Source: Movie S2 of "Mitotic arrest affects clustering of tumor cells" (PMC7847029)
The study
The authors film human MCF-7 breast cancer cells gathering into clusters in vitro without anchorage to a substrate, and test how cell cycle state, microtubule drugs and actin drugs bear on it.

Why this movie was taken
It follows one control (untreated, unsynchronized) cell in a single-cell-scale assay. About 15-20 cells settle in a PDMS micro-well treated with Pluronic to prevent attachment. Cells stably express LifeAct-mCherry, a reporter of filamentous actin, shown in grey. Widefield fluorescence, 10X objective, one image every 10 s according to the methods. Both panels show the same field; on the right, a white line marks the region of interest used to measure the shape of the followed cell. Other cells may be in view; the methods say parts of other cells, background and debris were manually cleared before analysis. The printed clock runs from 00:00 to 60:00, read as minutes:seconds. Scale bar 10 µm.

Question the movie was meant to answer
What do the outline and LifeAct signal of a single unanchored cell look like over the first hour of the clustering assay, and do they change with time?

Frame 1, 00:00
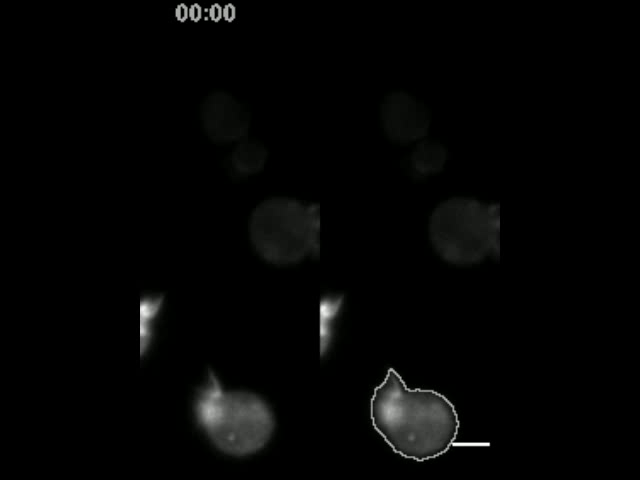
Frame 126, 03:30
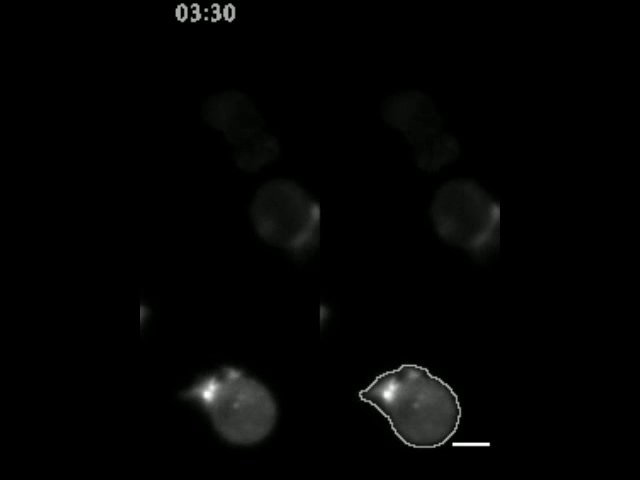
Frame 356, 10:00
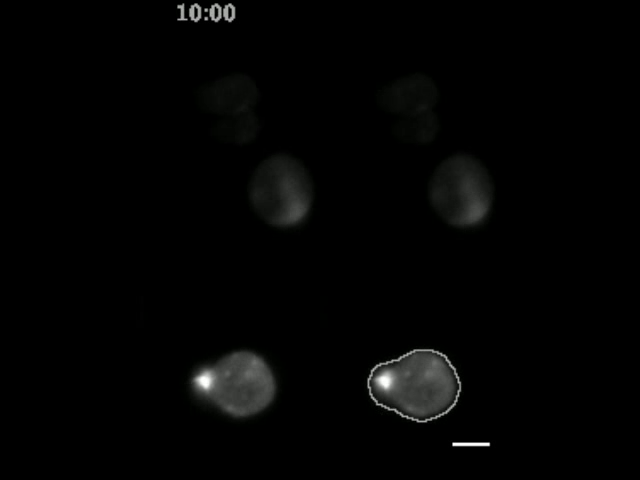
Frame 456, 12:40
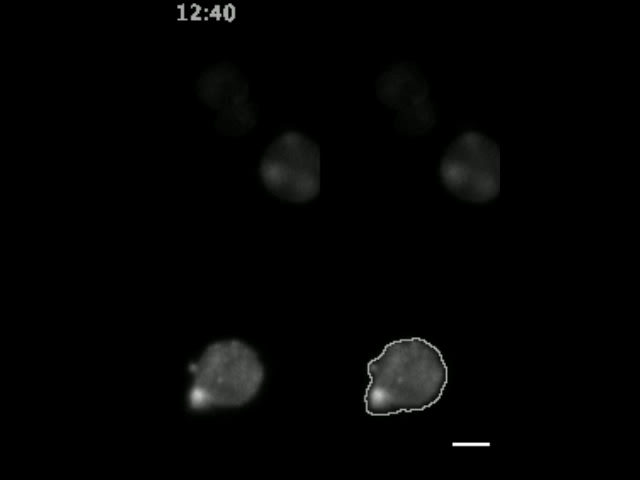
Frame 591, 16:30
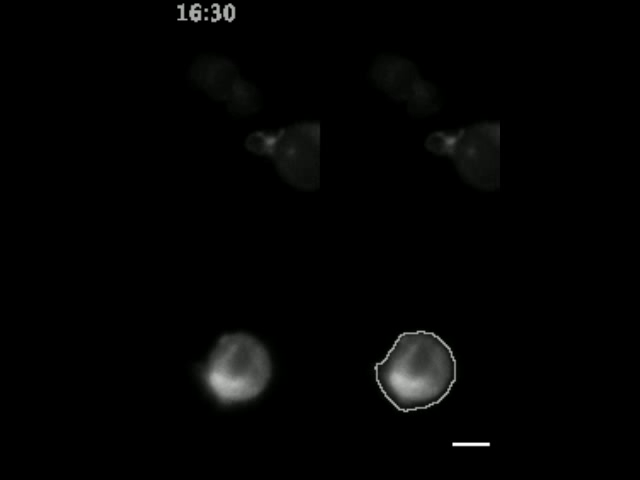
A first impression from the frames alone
One side of a cell with no visible contact or anchorage stays the active pole for an hour while the rest of the cortex stays smooth. Frames: in every sampled image with a clear profile, projections and LifeAct foci occupy one side, while the remaining outline is round and smooth. The pole's orientation swings widely, yet no second pole appears opposite it. At 31:40-34:40 internal landmarks turn with it, according to the notes. Structures within the pole turn over in tens of seconds, so the memory of position outlasts the actin structures that mark it. Inference: a slower component, such as ERM proteins, membrane composition, centrosome position or a uropod-like domain, may hold the site. A site inherited from detachment is also possible.

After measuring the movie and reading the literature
A floating cancer cell keeps one active side
One floating breast cancer cell pushed out actin-filled projections from a single side for an hour while the projections themselves reshaped every minute or so; most other cells scored did not hold their side this way, and lasting one-sidedness of floating tumour cells was already described in 2018.

What cannot be tested here comes first. Nothing marks ezrin, membrane or centrosome, there is no 3D imaging and no washout. What holds the active side is untested.

What is seen: in the one followed MCF-7 cell, projections and LifeAct foci stay on one side of the outline for 60 minutes. The pole side is 4.6 times brighter than the opposite periphery (median), and LifeAct stays concentrated around one angle in every frame. The pole drifts smoothly, 159 degrees net. It splays into two foci on the same side at 36-48 min and is blurred at 13-17 min, so continuity there is inferred. The structures are shorter-lived than the site: their pattern correlates 0.33 after one minute and 0.07 after three.

Does the site belong to the body? In 3 of 3 pole swings of 30 degrees or more after 20 min, interior texture turns the same way by a similar amount (-35/-52, +46/+54, +48/+38). In three calmer intervals pole and body disagree by 20-25 degrees, and overall a body-fixed model fits no better than a still body. The pole is carried by large rotations, with slippage. Before 20 min this could not be measured.

It does not generalise. Only 1 of 7 scored cells in untreated Movie S1 held its angle for 10 min, by a coarse measure. Fig. 6d shows an untreated cell with protrusions on several sides. The neighbour in this movie hands its activity from upper right to lower left at 33-35 min; its rotation could not be resolved. One CK666 and one latrunculin A cell show almost no asymmetry, but these drugs remove the protrusions themselves and cannot reveal a hidden mark.

The source paper shows one-sided cells in Figs 4b and 5a but speaks of dynamic protrusions and plots aspect ratio only. Fig. S6 shows nocodazole cells with untreated-like aspect ratio.

The idea is established. Lorentzen et al. describe poles of ezrin, actin and membrane lasting hours in suspended tumour cells, often inherited from a retracting protrusion, as a memory of earlier polarity. They found no alignment with the nuclear-centrosomal axis, which weakens the centrosome and uropod versions.

Verdict: the observation is real for this cell; its cause is open between a slow cortical domain (about 50%) and self-renewing branched actin (about 35%). New here is only one-minute turnover inside an hour-long site, in one cell.

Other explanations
1. Self-renewing branched actin with no separate slow marker: new protrusions start beside old ones. For: lost under CK666 and latrunculin (one cell each); graded decorrelation; 20-25 deg slippage between pole and body. Against: co-turning in the 3 large swings, though this zone would also be carried by a turning cell. About 35%; washout is needed to separate it from the best explanation.
2. External cue: a bright cell at the left edge, roughly 10 um away by eye, lies on the side the pole faces at 0-3 min, and the view is a cropped strip, so earlier contact is possible. It could set the site; it leaves view while the pole persists and later turns 160 deg. About 10% as the sustaining cause.
3. Passive drift or floor effect: cells move about 95 um/h. Against: the two drugged cells drift likewise without a pole. About 5%.
4. Projection: widefield can hide protrusions on the upper or lower face; 'smooth elsewhere' holds for the outline only. This is a limit, not a full alternative.
5. Centrosome or uropod version of the reader's inference: Lorentzen found the pole not aligned with the nuclear-centrosomal axis, and nocodazole-treated cells here keep untreated-like aspect ratio (Fig. S6c-d). Both weaken it; neither tests persistence in this cell.

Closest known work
Nearest: PMC5830403 (opened), Lorentzen et al. 2018. Same: one pole of ezrin, F-actin and membrane in suspended tumour cells, most keeping it for hours on poly-HEMA, few dynamic, sometimes protruding; breast ductal carcinoma cells included and MCF-7 in the cell list. Differs: mainly ezrin-GFP in SkMel2, a stable cap or spot. Left as new here: the 1-min turnover inside an hour-long site and a partial test of turning with the body, in one cell. PMC6744547 (opened in passages), review: cells keep a pole 'as remnant of a previous polarised state for hours' and rarely acquire one. PMC10300155 (abstract only): sc polarity in liver cancer cells. PMC4467435 (abstract only): microtubule-based microtentacles, a different structure.

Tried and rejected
'Body-fixed for 24-60 min', my first reading (r = 0.58, nulls at most 0.18), was narrowed to the large swings after checks. A check used temporal smoothing, which favours agreement; a check whole-hour rotation is unusable before about 20 min. 'Neighbour grows an opposite pole while the old one is bright' was withdrawn: upper-right periphery falls from 27.8 (32:20) to 9.5 (33:20) and 5.9 (34:00) while lower-left rises from 4.2 to 11.4, so it is a handover. Whether that cell rotated is undecided: texture correlation is mostly 0.3-0.55 and the totals (-100, -138 deg) are unreliable. It is also cropped. De novo pole formation is therefore not claimed. One pole per cell as a rule was rejected.

